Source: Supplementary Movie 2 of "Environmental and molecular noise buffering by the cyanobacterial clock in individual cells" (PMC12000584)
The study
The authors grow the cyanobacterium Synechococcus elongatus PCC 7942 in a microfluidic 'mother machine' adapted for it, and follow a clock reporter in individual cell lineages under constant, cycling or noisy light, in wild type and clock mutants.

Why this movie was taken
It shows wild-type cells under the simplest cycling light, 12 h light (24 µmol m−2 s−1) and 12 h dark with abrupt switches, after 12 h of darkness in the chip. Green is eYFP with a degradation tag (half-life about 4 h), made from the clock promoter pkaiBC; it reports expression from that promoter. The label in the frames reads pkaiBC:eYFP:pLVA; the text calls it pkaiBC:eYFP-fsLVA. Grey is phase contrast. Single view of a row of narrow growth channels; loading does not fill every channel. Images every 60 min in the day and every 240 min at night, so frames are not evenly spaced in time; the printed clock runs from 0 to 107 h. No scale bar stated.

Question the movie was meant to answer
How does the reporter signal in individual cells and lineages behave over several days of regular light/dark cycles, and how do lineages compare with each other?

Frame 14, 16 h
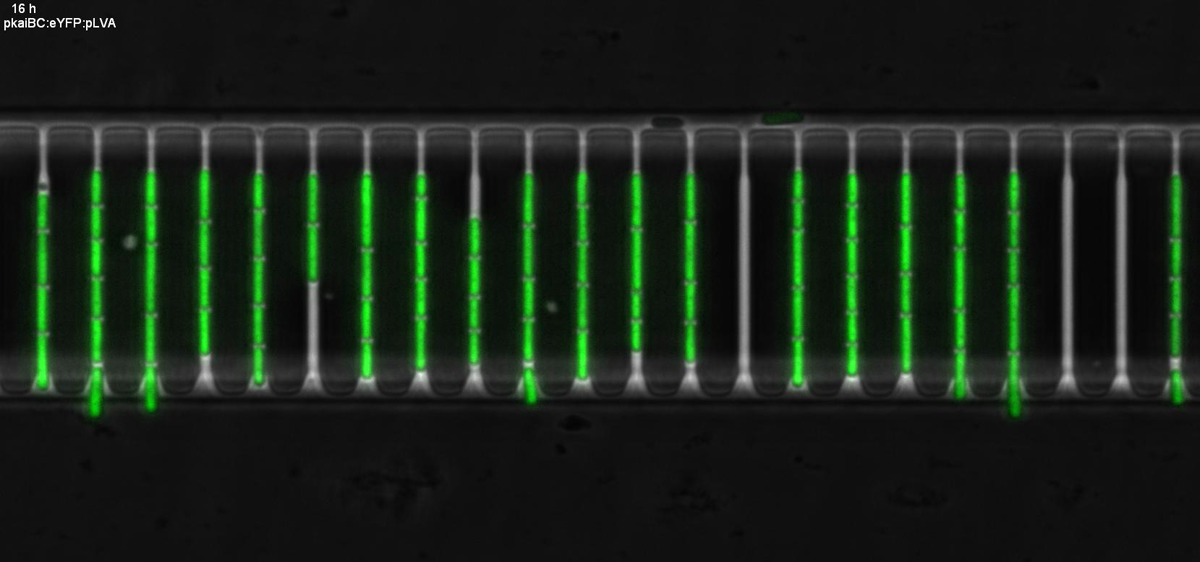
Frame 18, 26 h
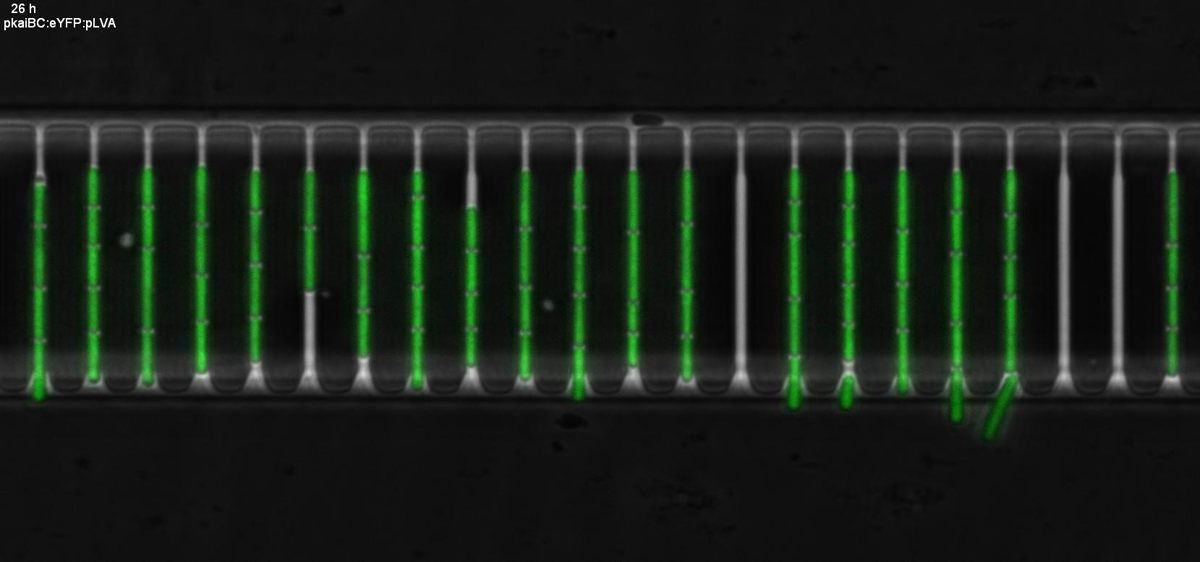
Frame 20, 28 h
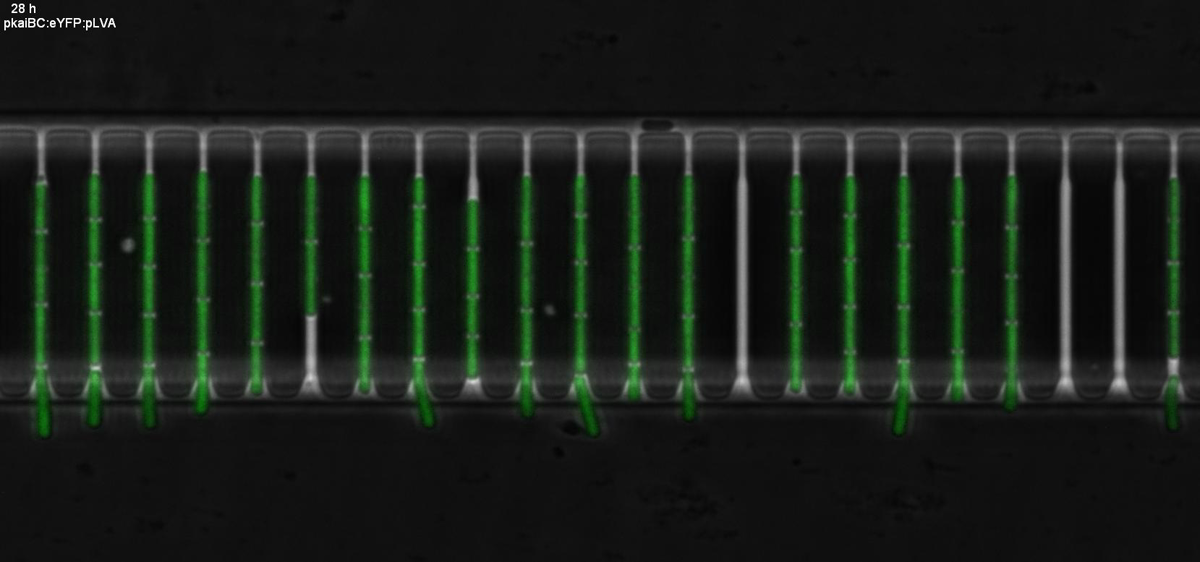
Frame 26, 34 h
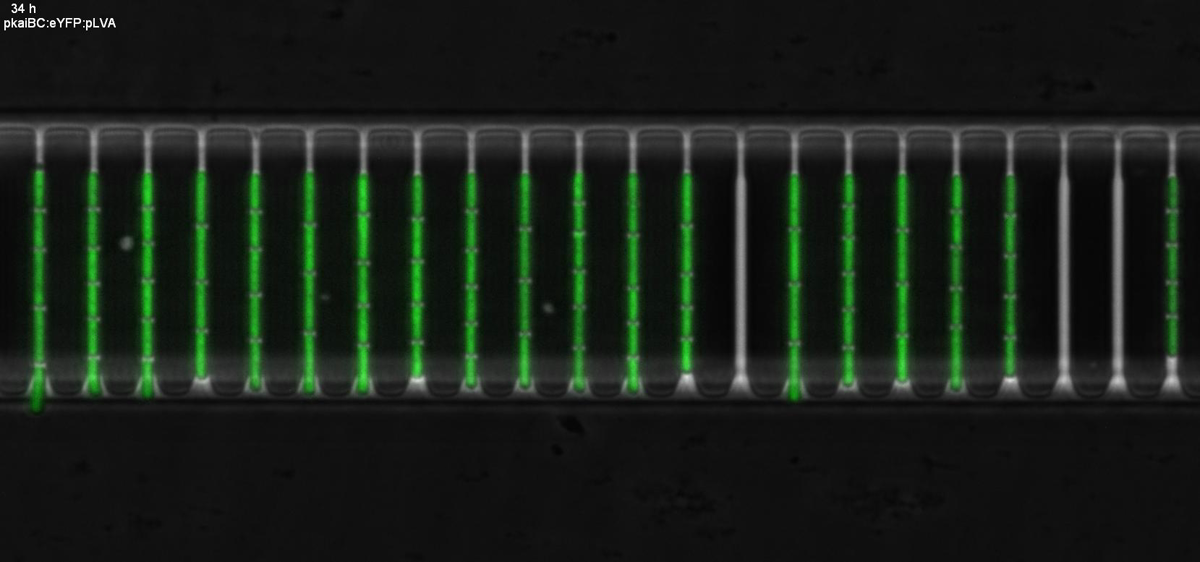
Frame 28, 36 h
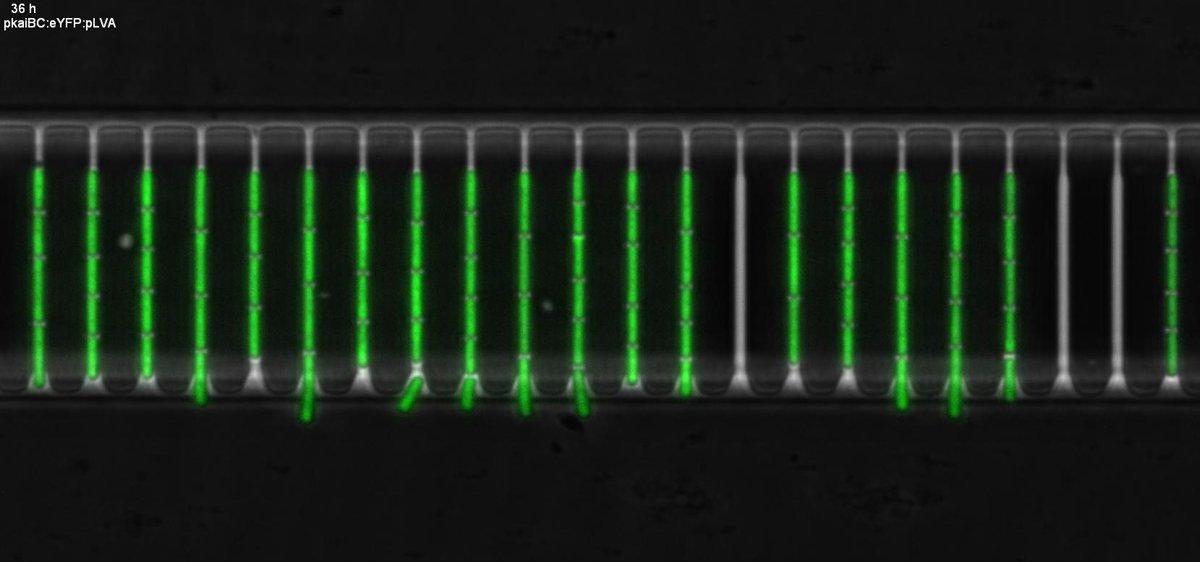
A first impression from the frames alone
The kaiBC reporter gains fluorescence after lights-off in non-growing cells. Seen: on all four nights every lineage is brighter 4 h into darkness than at dusk (about 6-21% in the notes' measurements), while division sites stay put. An end to dilution or slower proteolysis can preserve signal but cannot raise it, so new fluorescence must appear in the dark. Known: darkness represses transcription, kaiBC included, in this species. Inference: chromophore maturation or translation of mRNA left at dusk. Residual clock-driven transcription, or an optical or pH change on entering darkness, is also possible. If it is maturation, reporter peaks near dusk are displaced from promoter peaks.

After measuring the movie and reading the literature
Clock reporter brightens slightly after lights-off
In all 19 filmed channels of cyanobacteria, on all four nights, the clock reporter was roughly a tenth brighter four hours into darkness than at lights-off although the cells had stopped growing; why was not tested, and the paper's own graph already shows the rise.

What causes the gain was not tested: the movie has one frame per 4 h of night and no inhibitor, fixed-cell or constitutive control. What is seen is solid but modest.

Synechococcus shuts down much of its gene expression in the dark, so a kaiBC reporter might be expected to stop rising at dusk. In 19 of 19 occupied channels on 4 of 4 nights (76 of 76) the mother-cell region is brighter 4 h into darkness than at dusk: medians +11 to +14% along the channel centre, +9 to +12% across its width; a cruder mask gives +5 to +10%. Division sites, spreading at 0.06-0.09 per hour late in the day, stop moving. Clipping would hide gain, empty channels stay unchanged and the frame order is right. All channels share one field, and the percentage depends on display scaling; the paper's plotted mean suggests 7-9%.

The first reader is right that ending dilution cannot add fluorescence. Either new fluorescent protein appears or each molecule looks brighter. A reversible brightness change should give an extra drop at dawn; first-hour loss is smaller than second-hour loss at 4 of 5 dawns and slightly larger at one. This disfavours an optical, pH or bleaching effect without excluding it.

The amount of protein needed is small if loss stops at dusk: 15-26 min of dusk-rate production, a size that unmatured protein and leftover messages could supply. Later in the night the signal falls only 0.4-1.1% per hour, against about 12% per hour beyond dilution after dawn. So either tag-directed loss nearly stops, or synthesis balances it. If loss went on unchanged, 41-48% of dusk production would have to persist, which maturation alone could not provide. Also against a simple run-off pool, the gain did not track each lineage's pre-dusk slope. In constant light the reporter climbs past hour 12 as well, peaking near 13.5 h on the first day, so a peak after nominal dusk is ordinary for it.

The source paper has the phenomenon. Fig. 4a plots the rise at both light levels, Supplementary Fig. 17 shows single lineages, and Methods say peaks occur at night and cannot be timed because of transcriptional shutdown, so troughs were analysed. The concern about displaced peaks is thus already met for the light-dark phase measurements. Dark repression of kaiBC transcripts and dark growth arrest are published. What is left is the count, its match with growth arrest and an assumption-laden production budget; choosing between run-off and continued synthesis needs new experiments.

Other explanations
1) Continued transcription or translation for hours with continuing proteolysis (about 22%). For: the constant-light reporter still rises after hour 12; 41-48% of dusk production would suffice. Against: repression of kaiBC transcripts within 30 min; the source cites transcriptional shutdown. Not excluded.
2) Optical, pH or autofluorescence step on entering darkness (about 9%). Against: a reversible step should add a drop at dawn, yet first-hour loss is smaller than second-hour loss at 4 of 5 dawns (-0.133/-0.153, -0.139/-0.174, -0.143/-0.208, -0.177/-0.185) and slightly larger at the fifth (-0.177/-0.172). Weak, because growth and synthesis also change at dawn and the 24 h frame may straddle lights-on. Empty channels hold no fluorophore and cannot test pH. The shared field fits an optical cause. Not excluded.
3) Recovery from reversible bleaching when imaging slows from 1 h to 4 h (about 4%): same dawn argument, same weakness; the paper notes more bleaching sensitivity in the dark.
4) Loss of dilution alone: cannot raise signal; rejected.
5) Clipping or per-frame display scaling: rejected as cause because clipping acts the other way and Fig. 4a also rises; it does affect the percentage.

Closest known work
Nearest: PMC12000584 (source, opened): plots the same rise and says peaks fall in the night; left over is only the per-channel count (76/76), the match with growth arrest, and a rough production budget. PMC4494158 (opened): kaiBC transcripts repressed within 30 min of dark; mRNA, not reporter protein. PMC6275512 (opened): no visible growth or division in the dark; same arrest, no reporter rise in the passages read. PMC5605227 (opened): PkaiBC::luxAB in light-dark cycles, with dark readings omitted; notes a delay between KaiC phosphorylation and reporter output. PMC5785211 (opened): kaiBC as a dusk gene; no post-dusk reporter in the passages read. PMC8938947 and PMC13622061 (not opened; abstracts): maturation limits timing accuracy; fluorescence can misreport protein under translation inhibition.

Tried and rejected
Whole-frame threshold replaced by fixed mother-cell rows because the masked area changes; it gave a smaller median rise (+4.5 to +9.8%). Checked clipping, drift (up to 16 px, corrected), empty channels, grey level, printed clock and dawn step. Lineage correlations of gain with slope: none; with level: inconsistent. Stranded cell as non-growing control: rejected, it cycles. Noisy-day-end figure as a test: rejected, lights stayed on late. Ten literature searches found no other paper on reporter gain after dusk; they cover open titles and abstracts only.

